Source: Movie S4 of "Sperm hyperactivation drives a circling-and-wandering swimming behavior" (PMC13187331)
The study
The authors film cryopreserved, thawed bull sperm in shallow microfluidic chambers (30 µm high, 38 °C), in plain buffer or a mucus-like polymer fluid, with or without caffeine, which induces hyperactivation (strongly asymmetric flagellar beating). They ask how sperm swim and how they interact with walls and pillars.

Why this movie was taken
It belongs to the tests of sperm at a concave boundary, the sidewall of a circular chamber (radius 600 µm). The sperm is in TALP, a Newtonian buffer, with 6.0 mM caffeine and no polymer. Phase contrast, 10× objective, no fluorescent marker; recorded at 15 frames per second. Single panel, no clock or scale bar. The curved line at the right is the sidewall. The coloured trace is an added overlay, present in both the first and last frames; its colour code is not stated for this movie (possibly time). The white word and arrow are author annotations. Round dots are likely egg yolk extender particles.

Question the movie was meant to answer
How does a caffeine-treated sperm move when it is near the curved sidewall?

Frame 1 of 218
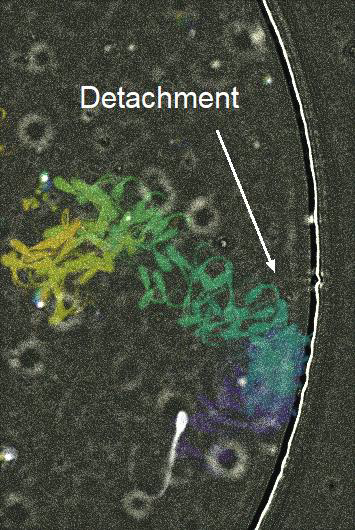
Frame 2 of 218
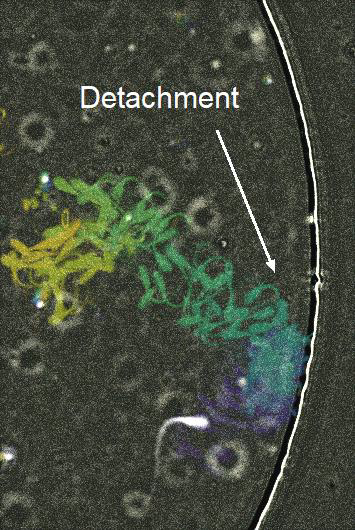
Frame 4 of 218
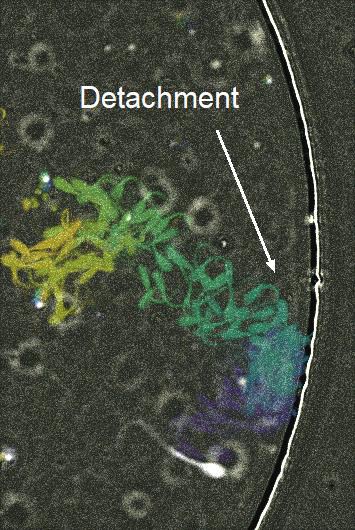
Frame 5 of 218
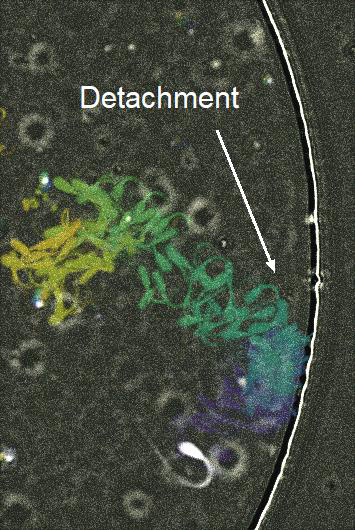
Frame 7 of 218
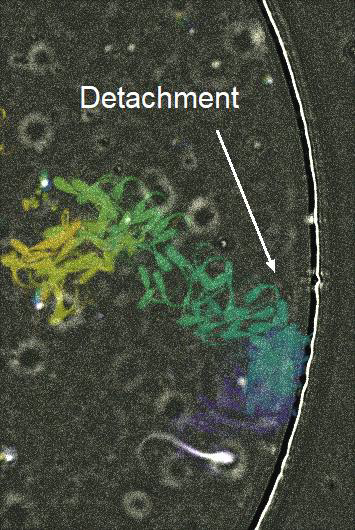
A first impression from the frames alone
The beat-averaged path bends the same way throughout, despite folds on both sides. Seen: the cell heads toward the wall, drifts along it toward the detachment mark, leaves obliquely inward, travels deeper into the chamber, and late (about frames 180-218) curves back. As displayed, each change of net direction is counterclockwise, and together they make roughly a half-turn or more. Notes judged beat asymmetry only by counting folds, which is weak at 15 frames/s and can be scrambled by rolling. Inference: a small one-sided bias may survive averaging and appear only as path curvature, so part of the departure could be the cell's own slow circling rather than a chance release. The wall itself forces one of these turns, and a few same-sense turns could be chance.

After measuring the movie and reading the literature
One sperm's bent path is probably chance
The leftward bending of this sperm's path reverses at the end and is no more than chance would give, but 1 of 8 caffeine-treated wandering sperm measured in the same paper circled steadily clockwise although its tail folded equally often to both sides.

The claim fails on one of its own terms first: the path does not bend one way throughout. The sperm approached the sidewall, dwelt there, left and curved back. I tracked it in every frame. Beat-averaged heading turns from near 5° to about 90° at the wall, near 145° on departure, then about 245°; but the last twenty frames swing about 160° clockwise. In the wall dwell the cell barely advances and its heading depends on the filter.

The arc does not exceed chance. The film lasts about three and a half of the paper's persistence times. Net turning changes sign with block length, and neither sign-flipping nor simulated persistent random walks reject chance on the whole track; the one low value (0.03) rests on a single turn. The negative is weak: a bias of 1 rad/s would be caught about a third of the time. Slow circling as the cause of this departure is unsupported, not refuted.

The wider idea is met in 1 of 8 wandering cells measured across Movies S2, S4 and S5. In Movie S2 (same medium and caffeine) the upper cell turns clockwise almost linearly for 500 frames, nearly four turns, far from the sidewall. Random walks match that in at most 0.3% of runs; a coarser test gives only 0.015, its floor, which would not survive correction for eight cells. Its flagellum folds equally to both sides, 175 against 179, whereas a neighbour spinning in place folds to one, 156 against 2, so the measure can detect a locked cell. A second cell turns one way (p 0.01) beside a pillar that could cause it; the others show no consistent bias.

The source paper treats wandering as an unbiased random walk and reports handedness for circling cells in polymer. Figures 1c and 3b show loops and curved wandering tracks without signed curvature. Supplementary Figure S8, on dwell and scattering, was not seen as an image. The nearest work opened says that rolling bull sperm swim progressively while non-rolling ones circle; mouse sperm agree, and simulations argue that rolling does not simply filter out asymmetry. What is left as new is one two-sided yet handed cell.

Seen: slow one-way circling with balanced folds. Untested: its cause (glass surface, or unequal time per side in each roll), full-rate rolling, depth and frequency among cells. The 15 frames/s rate of Movie S2 is assumed. Decisive test: signed heading drift over minutes in many wandering cells far from walls, with focal depth recorded.

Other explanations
1. S4 has a true weak counterclockwise bias (about 15%). For: arc to frame ~196. Against: terminal clockwise reversal; no whole-track null beaten; balanced folds in the free part. The wall-phase fold excess has the opposite sign to that of the counterclockwise spinning cell S2C, so it does not predict a counterclockwise turn.
2. Wall steering alone makes the S4 turns. Explains approach-to-exit, not the 159° to 245° turn about 200 µm from the wall.
3. S2A is ordinary non-rolling circling. Against: both fold sides equally common throughout, while S2C spinning in place has 156 v 2. Not excluded: unequal dwell within each roll, unresolved at 15 fps.
4. S2A turns because a rolling cell near glass feels a hydrodynamic torque. Plausible, predicts a sense set by floor or roof; untested.
5. S2A is the chance extreme among eight cells. Against: p below 1/2000 and at most 0.003 by two nulls; for: the coarse test (0.015) does not survive correction.
6. Background flow. A drifting particle in S4 moves about 1 µm/s; a non-moving cell beside S2A stays still.

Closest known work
Nearest, PMC8387022 (opened, passages): bull sperm in TALP and polymer; rolling cells swim progressively, <5% in TALP beat in plane and circle, infrequent rolls flip the sense. Left as new: one caffeine-treated cell in TALP with evenly two-sided folds that nonetheless circles one way.
PMC13187331 (source, opened): the same cells, treated as an unbiased random walk; no signed analysis found in what I read.
PMC4354980 (opened, passages): mouse; non-rolling cells circle with sense set by side (>50 cells), sparse rolling flips it, rolling hyperactivated cells average to near straight.
PMC11809349 (opened, passages): simulations; asymmetry unlikely to be simply 'filtered out' by rolling; local loops on global revolutions.
PMC4438609 (search abstract only): bacteria near surfaces circle with a surface-dependent sense; a possible mechanism.
The paper's ref. 53 was not identified or read; a title search for a hyperactivation/boundary paper did not return it.

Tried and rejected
Fine-smoothed heading: meaningless during wall dwell. S4 fold excess as cause of the turn: it occurs at the wall, with the wrong sign. Movie S5 as replication, 8-frame blocks: S5a -88 (p 0.34), S5b +258 (p 0.01), S5c -144 (0.43), S5d +21 (0.90), S5e -108° (0.31); mixed signs and pillar-confounded. S2B: -421 to +72° by block (p 0.36-0.91; null p 0.06-0.73), windows of both signs. Beat-scale rotation sense of S2A is nearly balanced (counterclockwise fraction 0.52), so its handedness shows only in the slow path. S2C's path sense is aliased at coarse blocks and was used only as fold-side and spin control. Folds in S5 were not measured.

